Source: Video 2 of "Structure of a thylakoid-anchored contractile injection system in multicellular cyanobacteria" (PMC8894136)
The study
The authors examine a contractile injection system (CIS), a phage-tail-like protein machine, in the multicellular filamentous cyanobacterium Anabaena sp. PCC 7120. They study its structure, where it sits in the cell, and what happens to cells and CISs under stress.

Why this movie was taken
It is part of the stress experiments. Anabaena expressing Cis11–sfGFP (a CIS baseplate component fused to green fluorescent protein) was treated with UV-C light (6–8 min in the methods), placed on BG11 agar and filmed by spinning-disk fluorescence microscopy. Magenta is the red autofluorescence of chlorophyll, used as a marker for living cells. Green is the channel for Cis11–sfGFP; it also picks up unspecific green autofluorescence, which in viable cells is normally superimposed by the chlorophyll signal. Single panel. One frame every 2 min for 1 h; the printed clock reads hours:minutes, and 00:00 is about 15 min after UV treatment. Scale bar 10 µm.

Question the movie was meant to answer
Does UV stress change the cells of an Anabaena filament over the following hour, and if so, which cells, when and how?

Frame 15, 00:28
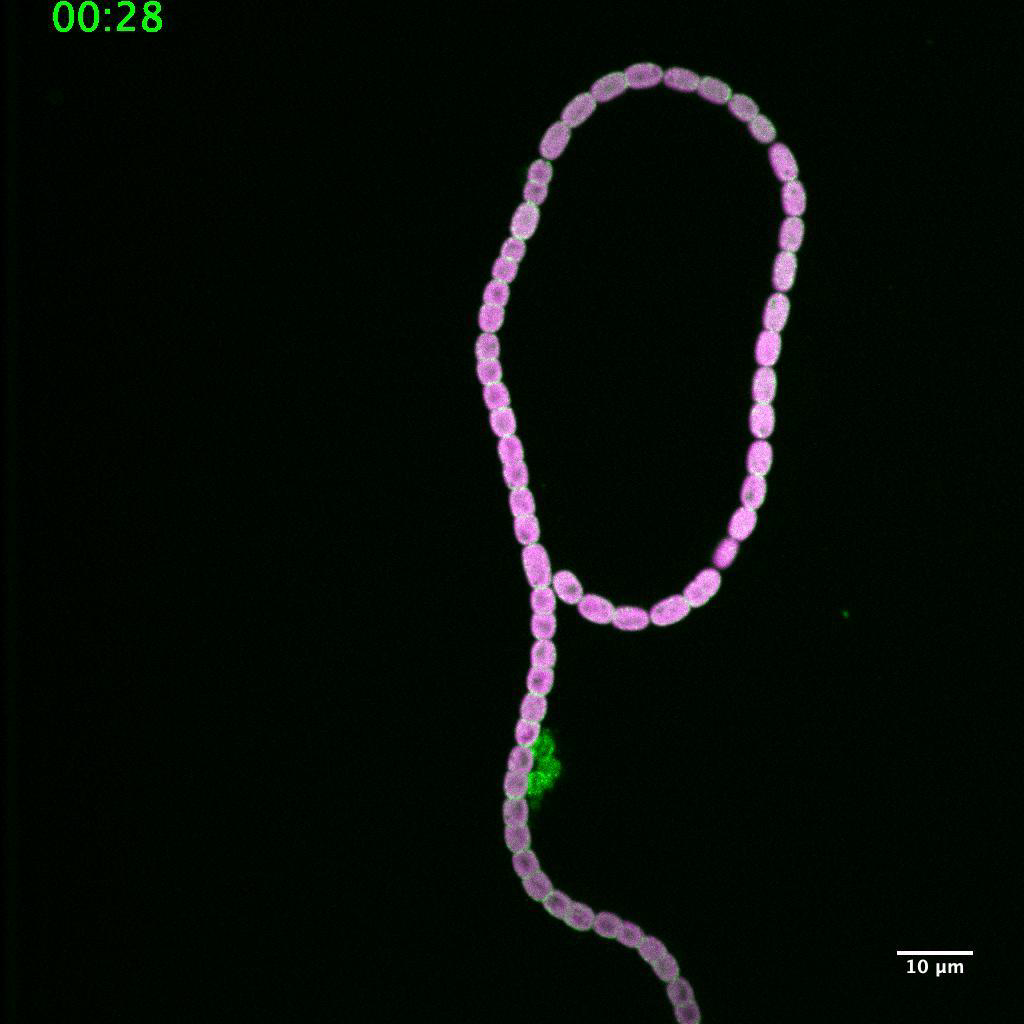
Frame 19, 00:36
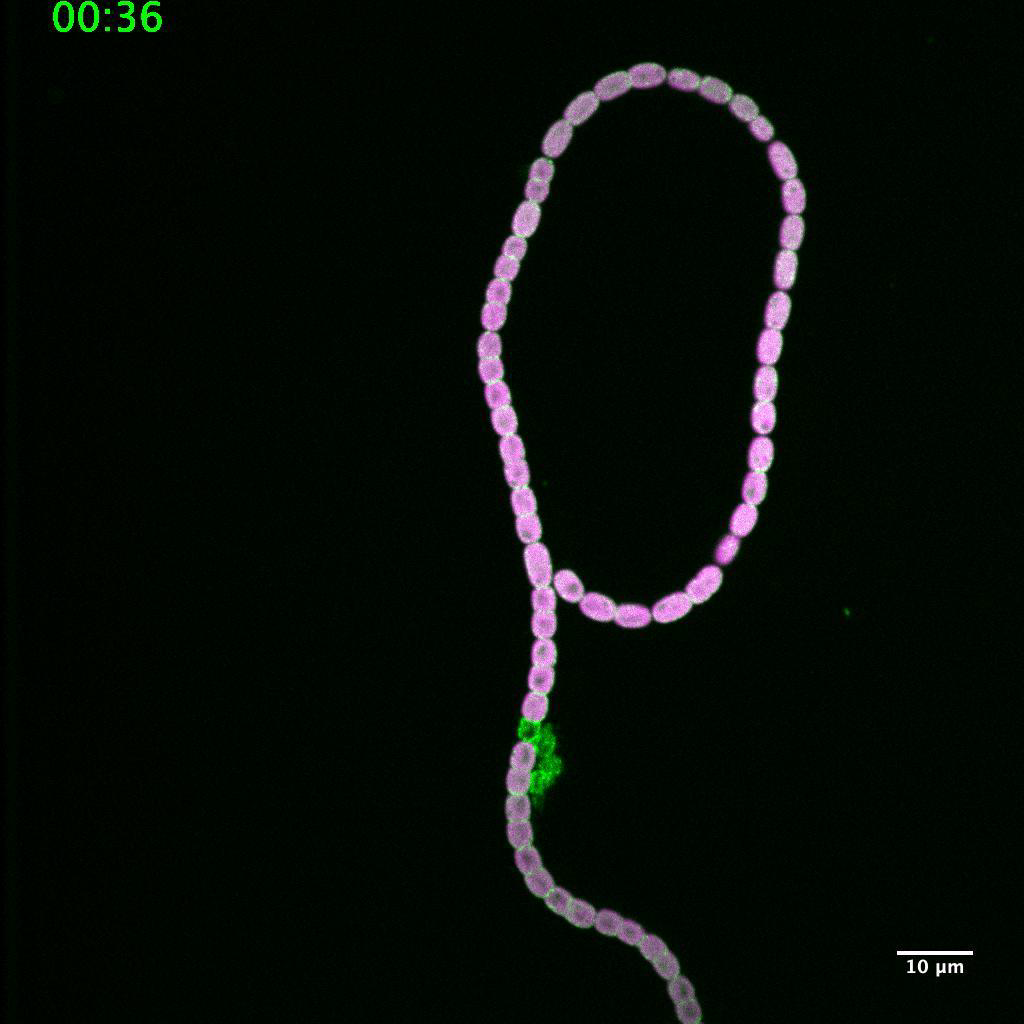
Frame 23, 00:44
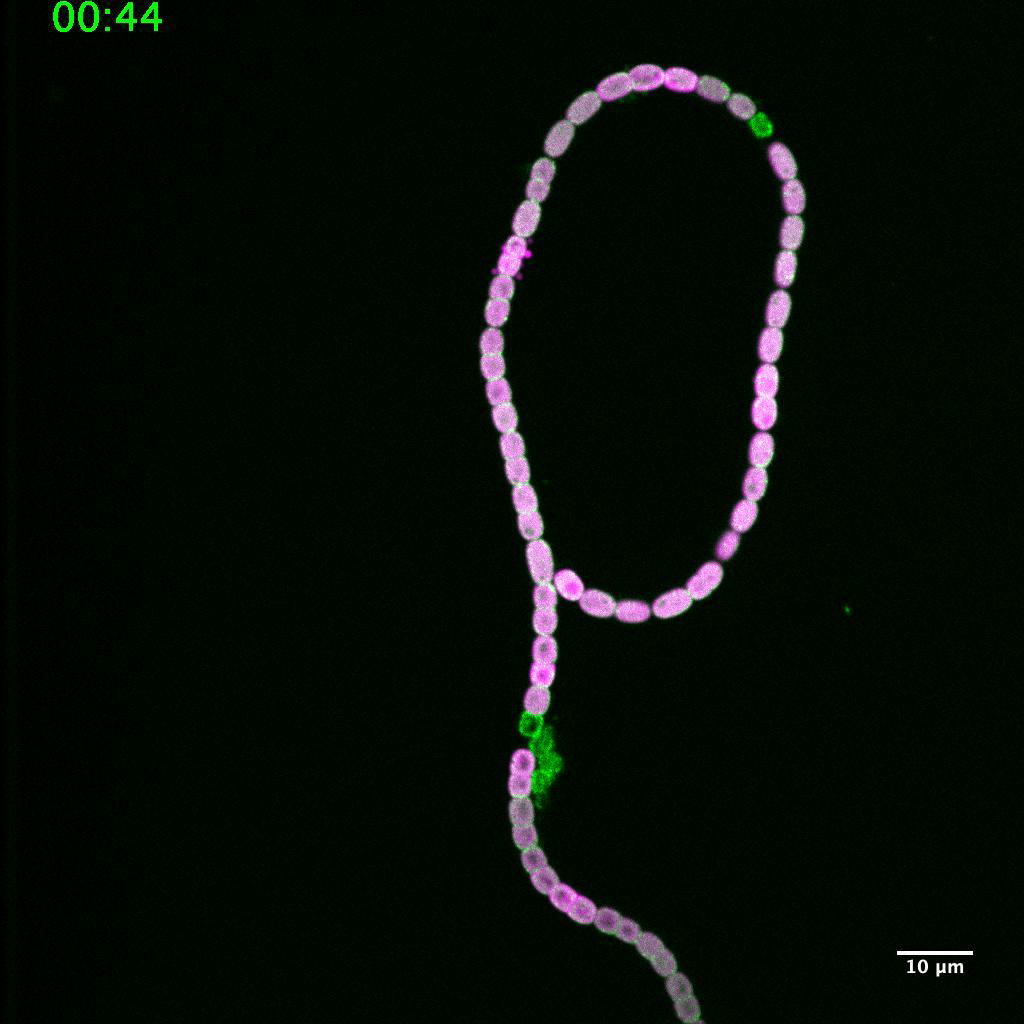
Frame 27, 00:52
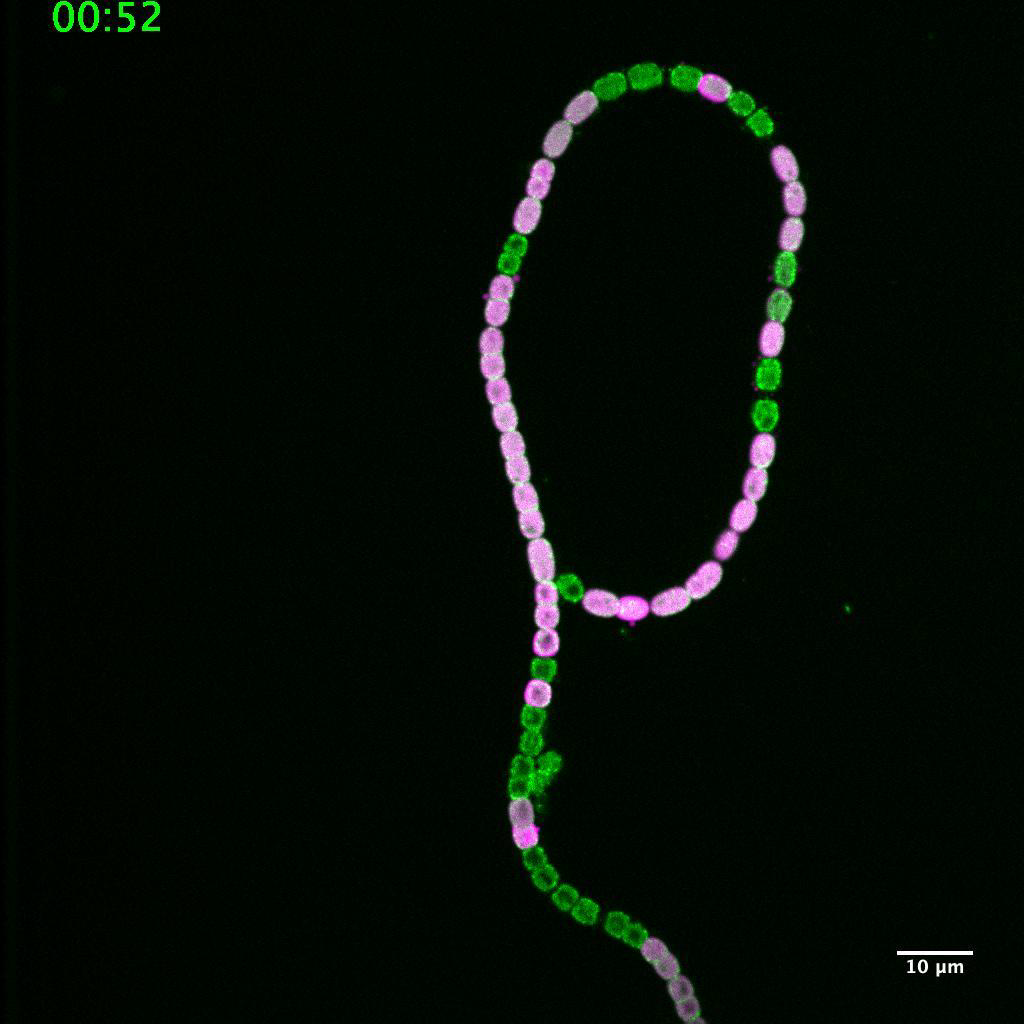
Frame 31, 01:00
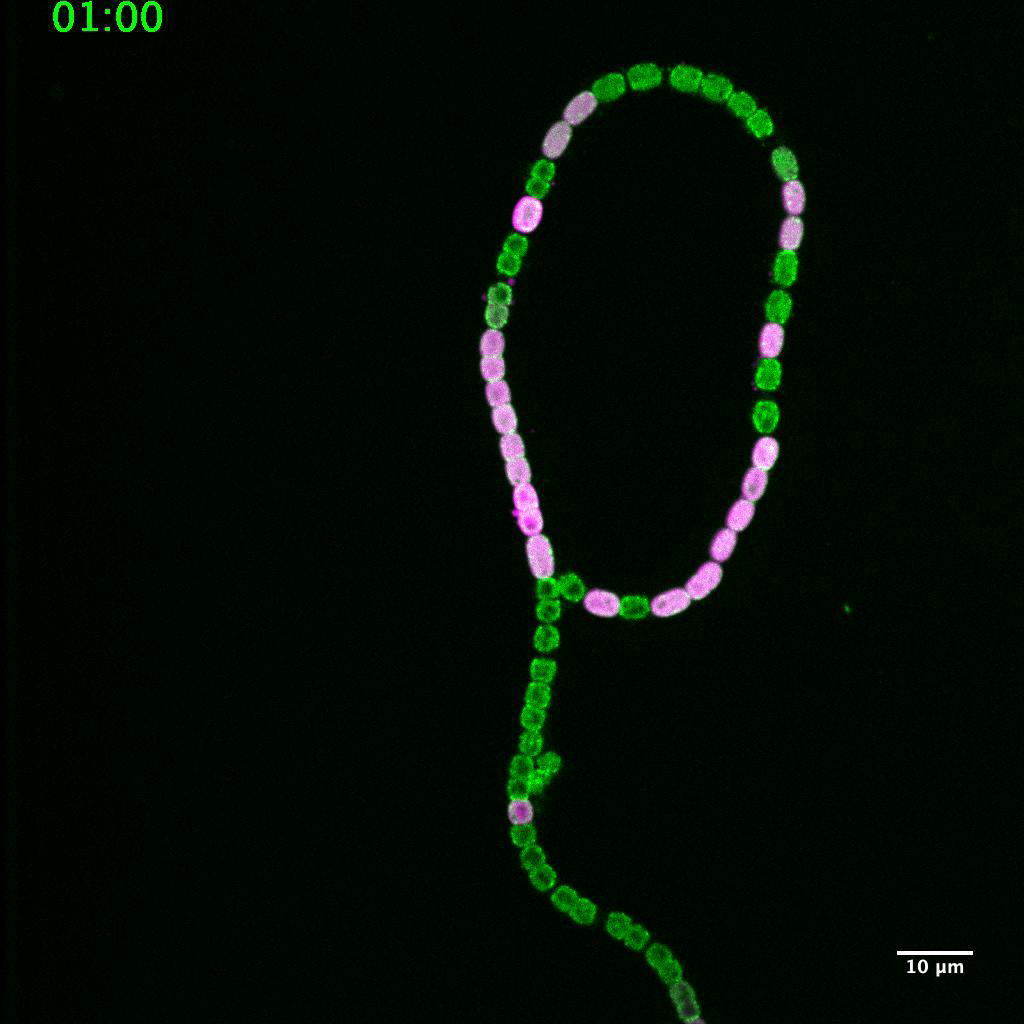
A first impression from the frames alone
A chlorophyll-channel flash precedes pigment loss and marks cells minutes before they become ghosts. Seen: individual cells brighten in the chlorophyll channel while nearby cells stay level, then lose the signal within one or two frames. The notes count this in 35 of 38 dying cells. Known: fluorescence rises when absorbed light is no longer used by photosynthesis, and phycobilins can leak into a red channel. Inference: photosynthetic energy use, or phycobilisome coupling, fails before the envelope does, so death has an ordered sequence with a point of commitment. The background treats chlorophyll only as a marker of living cells, yet here its maximum marks the cells about to die. Shrinkage that concentrates pigment is an alternative.

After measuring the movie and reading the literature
Dying cyanobacterial cells flash red before losing pigment
In one filmed Anabaena filament after UV treatment, 35 of the 38 cells that lost their red glow first became brighter red for a few minutes, and in some of them red material can be seen leaking out; a loosened light-harvesting antenna would explain this but was not tested.

Two things first. The flash was not found in the only other usable movie, and its cause cannot be tested with these data: there is no spectrum, lifetime, permeability dye or less-illuminated control.

What is seen, in one filament: cells do not simply fade when they die. Of 38 that lost their red signal, 35 first brightened by more than 7%, and 34 by more than 10%, within 12 minutes before loss; three did not. The interval from clear brightening to loss is 2-8 minutes. Rises above 10% away from death were confined to two badly tracked edge cells (5 of 684 cell-frames). Leaving those two onsets out, 25 of 25 cells that clearly flashed by frame 26 were dead by frame 31. Four late flashers were still red at the end and are censored. Small rises are less specific: at 5%, 30 of 33 died.

The rise is a gain in emission. Integrated red increased in 31 of 38 cells (median 1.30) while median area was 1.03, so shrinkage fails as the main cause. Green in the same cells (0.97) and non-dying neighbours (0.96-0.97) stay flat, which argues against focus and gain. Bright cells flash less, as expected from display clipping.

What brightens is inference. Red grows two- to threefold just outside the cell outline and fills red-only blebs in displayed cells. The channel was excited at 575 nm, where phycobilins absorb, and ghosts keep thylakoids yet only 6-8% of the red. In this species about 3% uncoupled phycocyanin supplies 22% of 650 nm emission. I favour antenna detachment followed by leakage (about 65%). Loss of photochemistry alone is the main rival. The reader's claim that energy coupling fails before the envelope is not shown: the rim peaked after the core in 18 cells, together in 15, before in 5 (p=0.10).

Video 4, wild type and CIS mutant, gave 0.88-0.89 at the last point before loss instead of a rise. Slower sampling would still have shown it in 66-80%; clipping and brightfield blending weaken the test. Imaging light may contribute to the flash.

The paper treats red as a chlorophyll marker of living cells. Extended Data Fig. 7d shows the bright cells and blebs without comment. Antenna uncoupling and phycocyanin release on lysis are known in bulk. What is left as new is the timing in single cells: a caution, in this one filament, against reading red brightness as health.

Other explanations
1. Loss of photochemistry (photosystem II closure) without antenna detachment: about 20%. For: would raise fluorescence, and core red rises first on the median curves. Against: does not explain red outside the outline or in blebs.
2. Antenna unquenching (orange carotenoid protein release, state transition): about 8%. Same weakness; no direct test.
3. Shrinkage concentrating pigment: about 2%. Integrated red rises in 31 of 38, median area 1.03; 6 of 38 cells had area <0.95, so it could add in a few.
4. Focus, gain, drift, neighbour glare: about 3%. Green 0.97, neighbours 0.96-0.97. Part of the ring signal may be optical spread from a brighter cell, but blebs are discrete.
5. Imaging light as co-trigger: cannot be excluded. Prolonged illumination raised uncoupled phycocyanin from about 3 to 10% in Anabaena. This would concern the trigger, and might explain why Video 4 lacks the flash.

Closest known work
Nearest: PMC7203587 (opened). Same: Anabaena PCC 7120, 580 nm excitation, uncoupled phycocyanin strongly raises emission, more after illumination. Differs: bulk lifetimes, no death, no single cells.
PMC4021604 (opened): induced lysis of Synechocystis releases fluorescent phycocyanin, used as a leakage marker; bulk, hours, no flash before loss.
PMC4673099 (opened): uncoupled phycobilisomes in PAM signals; no death.
PMC3247844 (opened): red/green viability assay; loss of red read as chlorophyll breakdown; no time course of a rise in the passages read.
PMC3231140 (opened): 543 nm excitation used to collect phycobiliprotein autofluorescence in Fremyella; no death.
PMC11861008 (opened): viability by flow cytometry; no flash in the passages read.
PMC2518951 (not opened; abstract opening): light-induced decoupling in red algal phycobilisomes.
Left as new: the single-cell timing, a red rise 2-8 min before loss in 35 of 38 cells of one filament. Nine searches found no such report; they cover open-access titles and abstracts only.

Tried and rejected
First segmentation filled the loop and was discarded. A first 7% scan gave spurious early onsets; repeated with a later start and four thresholds. Of 27 'flash then death' cells at 10%, two onsets are edge artefacts and were removed (25 of 25). Shrinkage, focus, gain and local glare tested and rejected as the main cause. Core-before-rim order per cell: 18 after, 15 tied, 5 before, p=0.10, not established. Replication in Video 4 negative; undersampling tested and not a sufficient excuse. Blebs were not counted. The three deaths without a flash (9, 28, 59) were not studied one by one; 28 lies beside the debris clump.

